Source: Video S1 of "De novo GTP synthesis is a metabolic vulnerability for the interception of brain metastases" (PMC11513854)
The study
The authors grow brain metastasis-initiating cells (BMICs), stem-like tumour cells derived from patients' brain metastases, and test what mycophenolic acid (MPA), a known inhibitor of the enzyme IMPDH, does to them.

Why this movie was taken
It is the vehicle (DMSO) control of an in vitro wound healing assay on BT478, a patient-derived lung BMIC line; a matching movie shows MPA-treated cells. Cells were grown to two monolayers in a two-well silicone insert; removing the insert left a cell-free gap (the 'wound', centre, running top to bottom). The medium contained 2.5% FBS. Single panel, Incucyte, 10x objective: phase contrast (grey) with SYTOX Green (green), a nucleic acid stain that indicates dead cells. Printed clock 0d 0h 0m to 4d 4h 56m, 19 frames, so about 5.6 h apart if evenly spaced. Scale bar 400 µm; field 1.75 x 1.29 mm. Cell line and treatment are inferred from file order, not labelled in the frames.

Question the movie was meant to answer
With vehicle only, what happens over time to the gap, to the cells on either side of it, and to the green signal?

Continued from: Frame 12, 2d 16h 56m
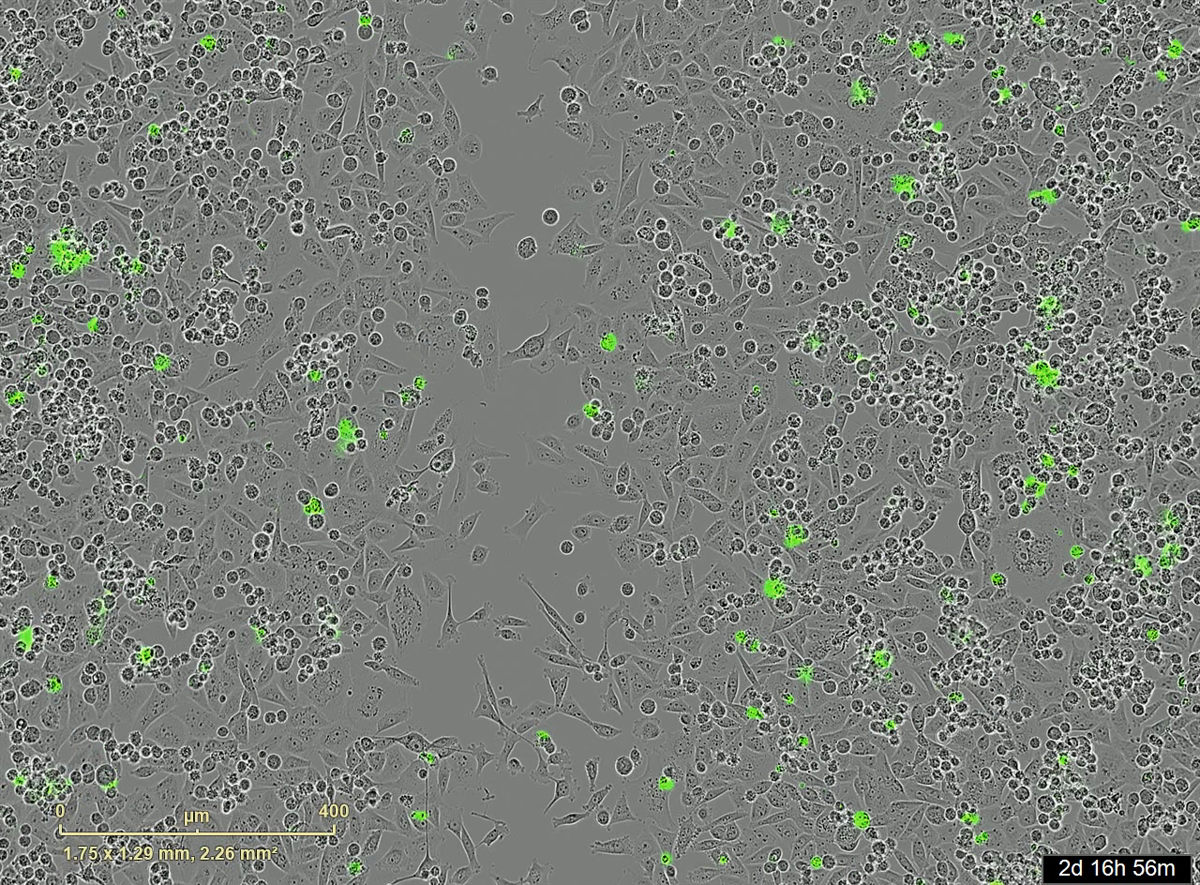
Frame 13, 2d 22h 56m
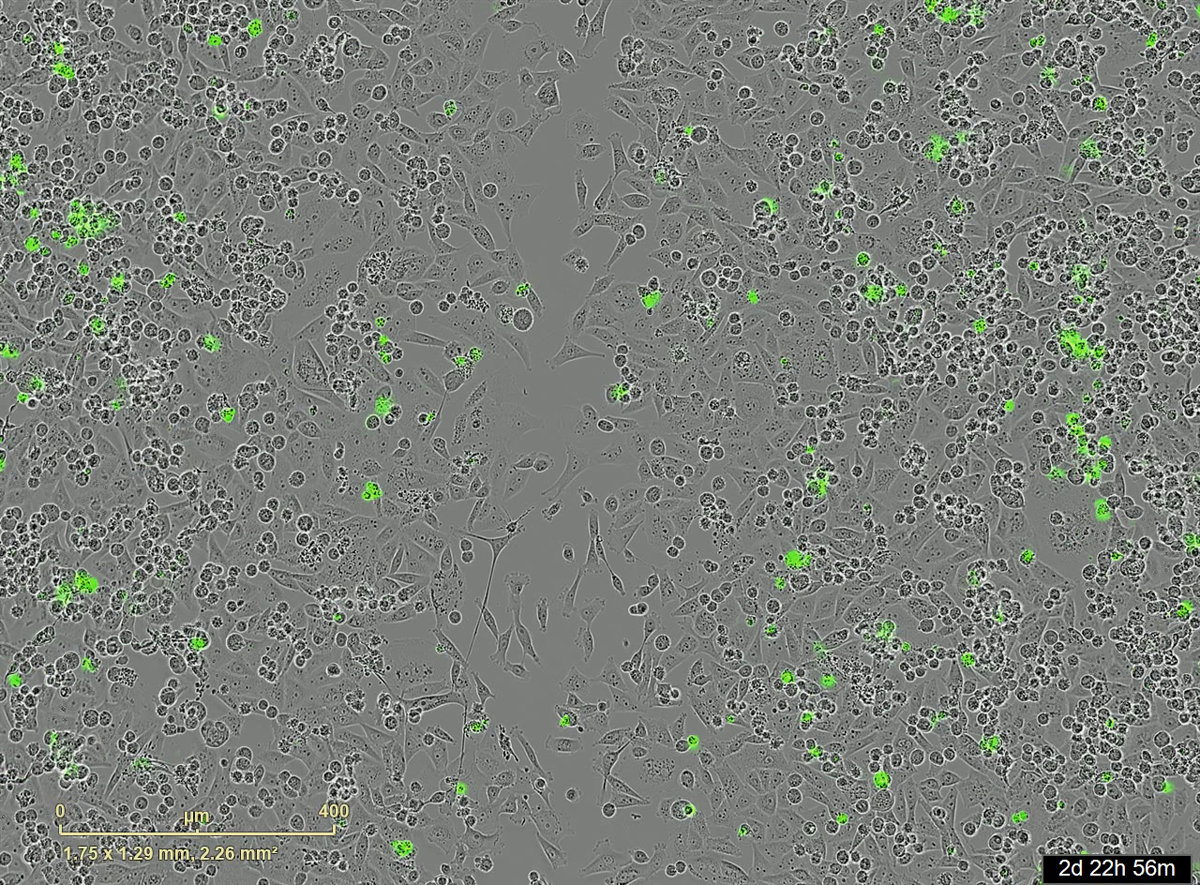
The BT478 cells are closing the gap rapidly, especially from the right. Corrected for field shift, the upper right margin gains roughly 60 to 90 µm, while the left moves less. A loose front of spindles and polygons leaves an upper channel about 70 to 130 µm wide. Near mid-height, a triangular cell from the right reaches so far toward a left-bank spindle that their tips are only about 25 µm apart. Cells probably still crawl individually, with division behind supplying more, though I cannot separate the two here.

The lower gap stays an open lattice. A branched cell near the left margin sends a thin process more than 150 µm along the gap rather than across it, so reach alone does not close space.

SYTOX Green uptake rises mainly on the right bank: the group near the large flat cell has grown, and a few rounded cells elsewhere are newly stained. This strengthens my reading of local death, perhaps from crowding or poor attachment. The flat cell and most clumped cells still exclude the dye.

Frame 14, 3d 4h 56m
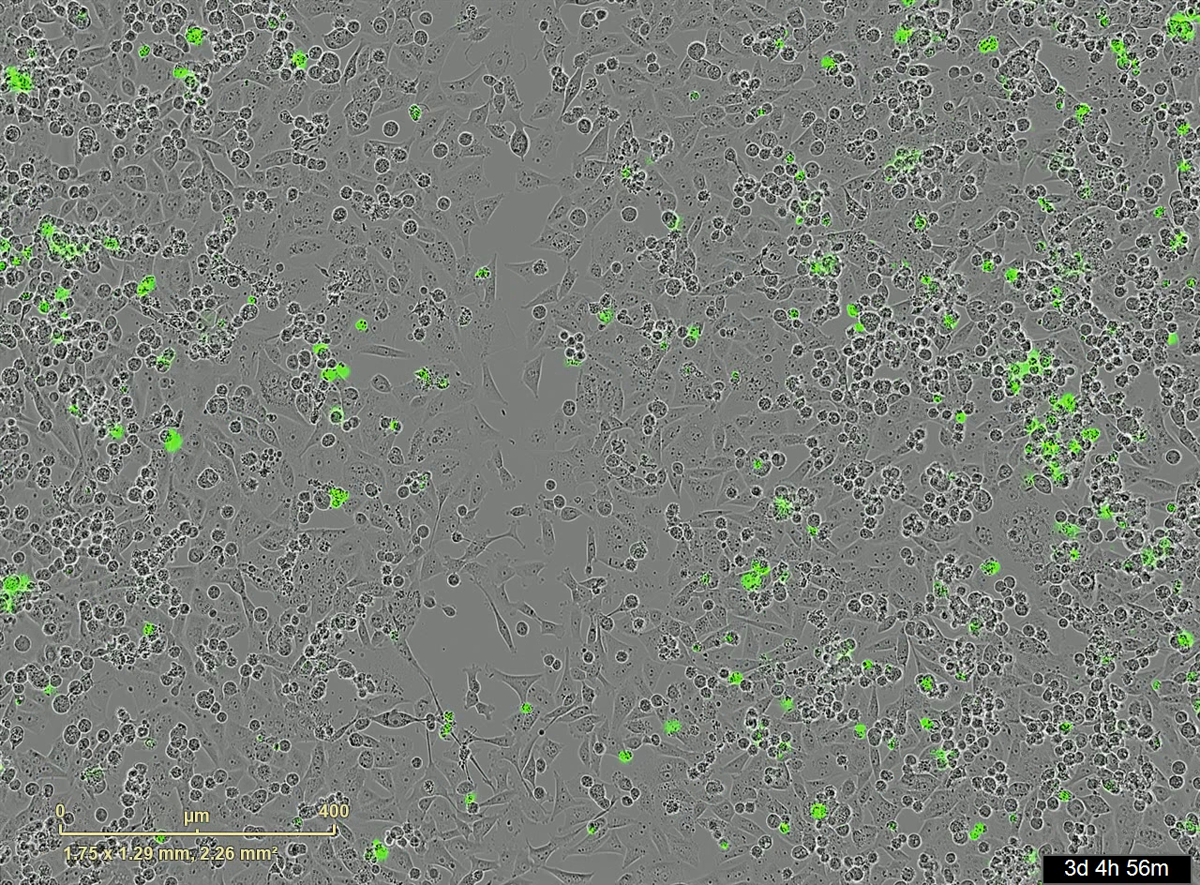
The BT478 margins have nearly stopped advancing, yet the cells keep filling the space piecemeal: roughly a third of the remaining bare substrate is covered in this interval. Corrected for field shift, the upper right margin hardly moves, while the left gains perhaps 10 to 20 µm. Near the narrowest point, the two facing cells have not met. Their closest edges are now about 40 µm apart instead of about 25, and what is probably the same right-hand cell has turned its long axis along the gap. Individual cells enter the channel above, and spread, multipolar cells occupy more of the lower gap, although a sizeable bare patch remains. Weak neighbour adhesion probably lets these cells change direction independently instead of pulling a sheet shut.

The branched cell's long process is no longer recognisable, so it probably retracted or reorganised, again showing how reversible protrusion is.

SYTOX-positive bodies increase mainly on the right bank. The group near the large flat cell broadens from a narrow column into a wider clump, supporting continued local membrane failure, although some spread may come from corpses shifting. The flat cell and most clumped neighbours still exclude the dye.

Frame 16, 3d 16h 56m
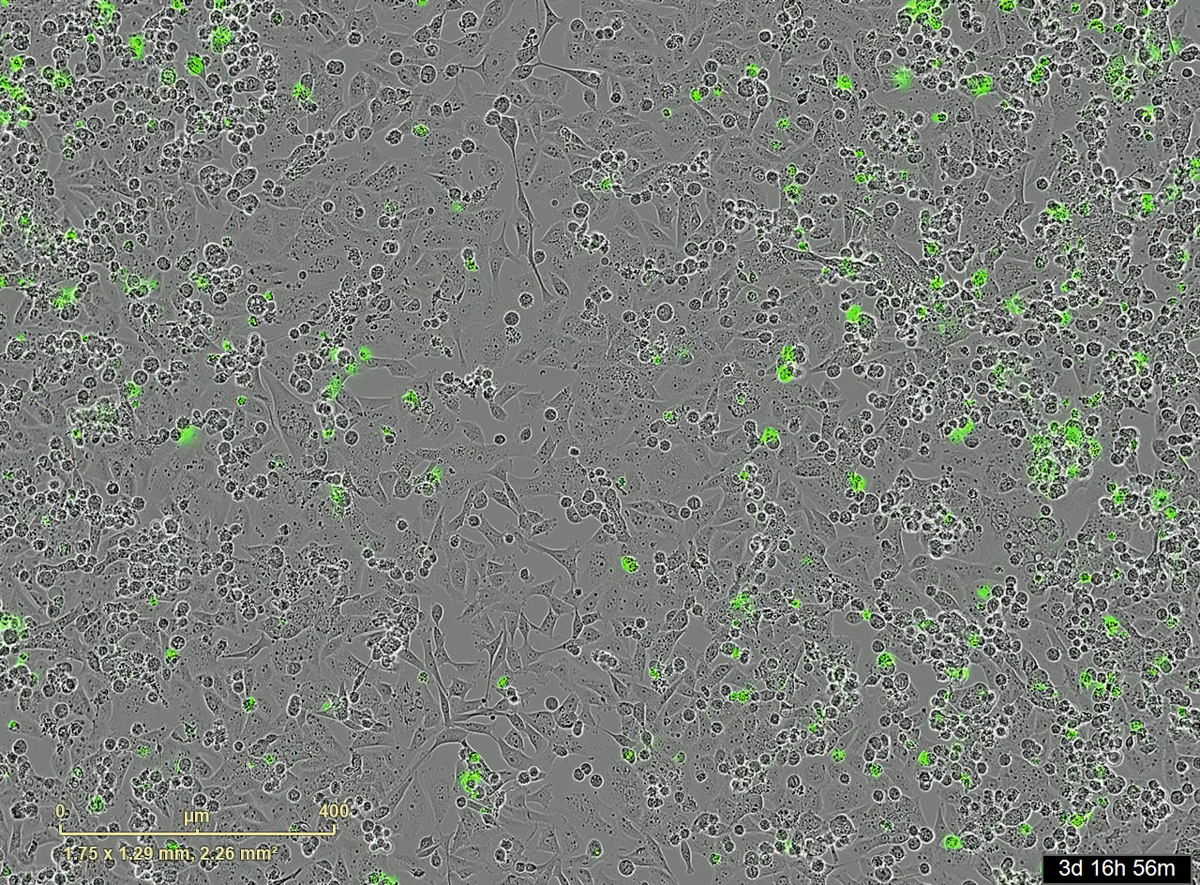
The BT478 cells have largely joined across the gap, leaving a patchy, loosely connected layer rather than a sealed sheet. Flattened polygons and spindles now occupy much of the upper channel, and the facing margins no longer form a clear boundary there. Bare pockets remain, the most obvious near mid-height and lower down. Division probably supplies cells while individual crawling distributes them.

Along the former upper channel, elongated cells form a strand roughly 250 µm long, either one very long process or spindles end to end. In the lower gap, multipolar cells cross processes in a star-like cluster. These cells probably keep protruding while remaining space and weak neighbour contacts leave their direction unconstrained.

Rounded cells thicken the clumps on both banks, so closure has not relieved the piling up. SYTOX-positive bodies become roughly a quarter more numerous, on both banks, but the total stained area hardly changes. The added bodies are therefore small and could be newly dead cells or fragments of older corpses. The group near the large flat cell has gathered into a compact, rounded clump without clearly growing, so some of its earlier broadening probably was rearrangement. Dead cells remain a minority.

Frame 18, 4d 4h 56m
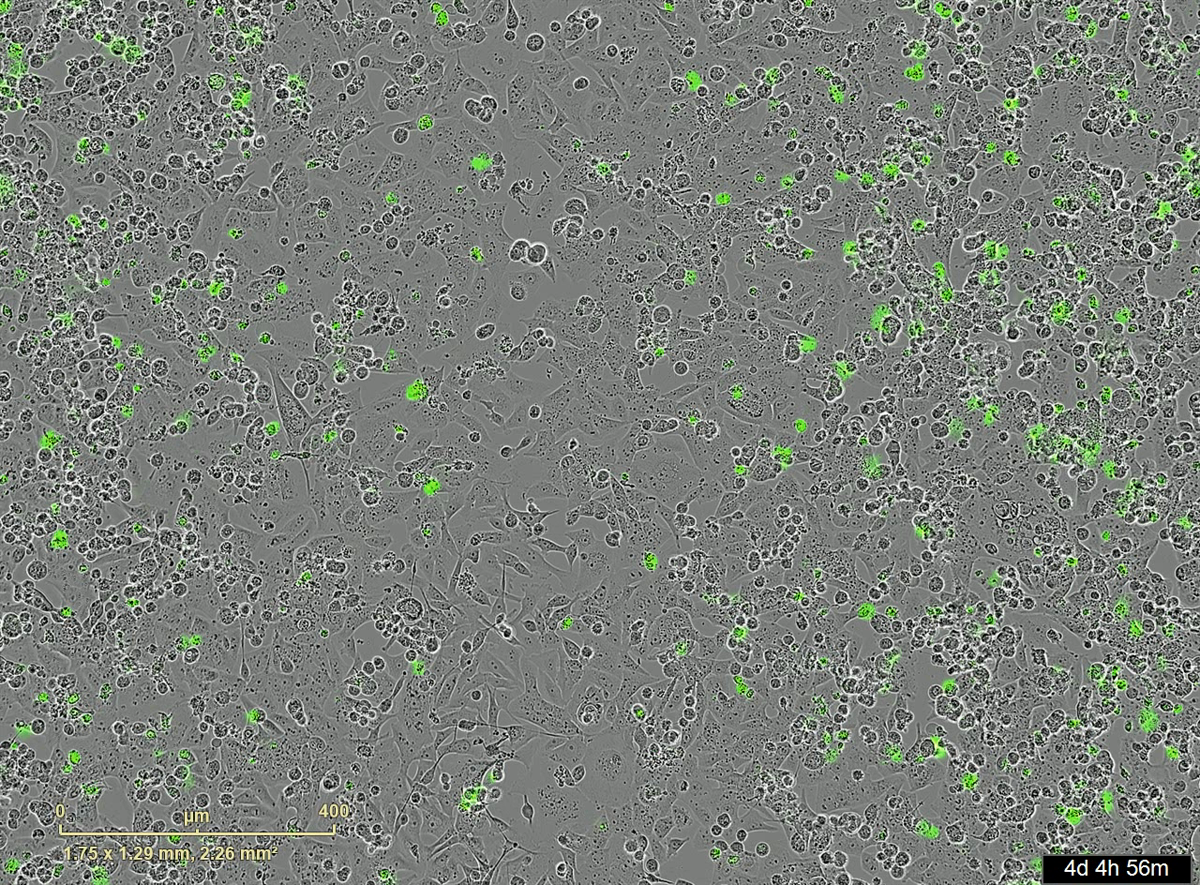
The BT478 cells are consolidating the joined layer: with no continuous gap left to cross, they now fill it in. Flattened cells occupy more of the mid-height and lower pockets, though small bare patches remain, so closure is extensive but not a sealed sheet. The long upper strand disappeared early in this interval, and the star-like group gave way to more closely packed spindles. Leading cells probably retract or redirect protrusions as neighbours take up the space.

Rounded cells remain abundant on both banks and now dot the former gap. Two large, touching SYTOX-negative spheres there could be dividing or loosely attached; I cannot tell which. Many flat cells look more speckled with fine dark granules, which could be vesicles or settled debris.

SYTOX-positive bodies rise by about a fifth in both number and stained area, proportionally most on the left bank, and some lie in the former gap. Membrane failure therefore continues after closure, as a minority of a crowded layer. On the right bank, by contrast, the compact stained clump has become looser and patchier, probably as corpses disperse or dye-bound nucleic acid is lost, not through recovery. Vehicle-treated cells thus closed most of the gap, probably by migration and division together, despite rising death.

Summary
BT478 cells, loosely attached stem-like tumour cells, close a gap mainly as loosely joined individuals, probably by crawling supplied by division, rather than as a cohesive sheet. At 0 h two sparse banks face each other across roughly 0.6 to 0.75 mm and cells cover about 59% of the field. By 6 h rounded cells have flattened, and through 22 h 56 m spreading adds to a slow advance; stragglers in the gap probably divide in place. The upper gap narrows at about 7 µm/h early and about 9 µm/h from 22 h 56 m to 1d 16h 56m, while both banks become denser, which suggests that growth feeds the advance.

The upper gap is about 300 µm at 1d 16h 56m, about 150 µm by 2d 10h 56m and about 70-130 µm by 2d 22h 56m, with single spindles and branched cells ahead of the margins. Long processes appear and vanish, and the lower gap fills as an open lattice. The banks have largely joined by 3d 16h 56m, and pockets keep filling until 4d 4h 56m, when cells cover about 99% of the field. Rounded cells accumulate throughout. SYTOX-positive bodies rise from about 30 to about 210, most steeply after 2d 10h 56m.

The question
With vehicle only, the gap closes extensively but not completely: 0 h, 2d 10h 56m, 2d 22h 56m and 4d 4h 56m show this clearly. Cells on both sides flatten, become denser and enter as loosely connected individuals, while rounded cells pile up behind them. SYTOX-positive bodies increase about sevenfold, and about fourfold relative to the area covered by cells. Stained area relative to covered area rises only by about a quarter, because the early corpses were large and the later bodies are small. Dead cells remain a minority; living cells pile up and were not counted, and some bodies may be fragments, so the movie does not show whether the dead fraction per cell rises.

The movie therefore answers gap and cell behaviour clearly, the green signal partly. It cannot separate migration from division, because lineages are not tracked. Its vehicle identity is inferred. The matching movie, presumably MPA, still has over 40% of its field uncovered at the end, which fits that inference, but it also starts sparser (about 33% covered), so the pair alone cannot assign the difference to the drug.

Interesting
1. Long, sometimes forked processes form and disappear between frames (2d 10h 56m, 2d 22h 56m). They could be exploratory protrusions of mesenchymal-like cells. The shapes are certain, their function is not. Imaging every few minutes with an F-actin reporter, with and without ROCK or Rac inhibition, would test this.

2. Rounded, mostly SYTOX-negative cells clump even beside bare substrate (2d 10h 56m). BT478 is propagated as tumorspheres in other work [PMC4695002], so they could be a weakly adherent, sphere-forming state; they could also be mitotic cells, or cells dying before membrane failure. The clumping is certain, its cause is not. Phospho-histone H3 and caspase-3 staining, replating and a more adhesive coating would distinguish these.

3. Very large, flat, granular cells persist among smaller ones; one on the right bank lies near a cluster of SYTOX-positive bodies (2d 22h 56m). They could be polyploid or senescent, and perhaps engulf corpses. Their size is clear, but the link to death rests on one site. DNA content, senescence-associated β-galactosidase and labelled corpses would test it.

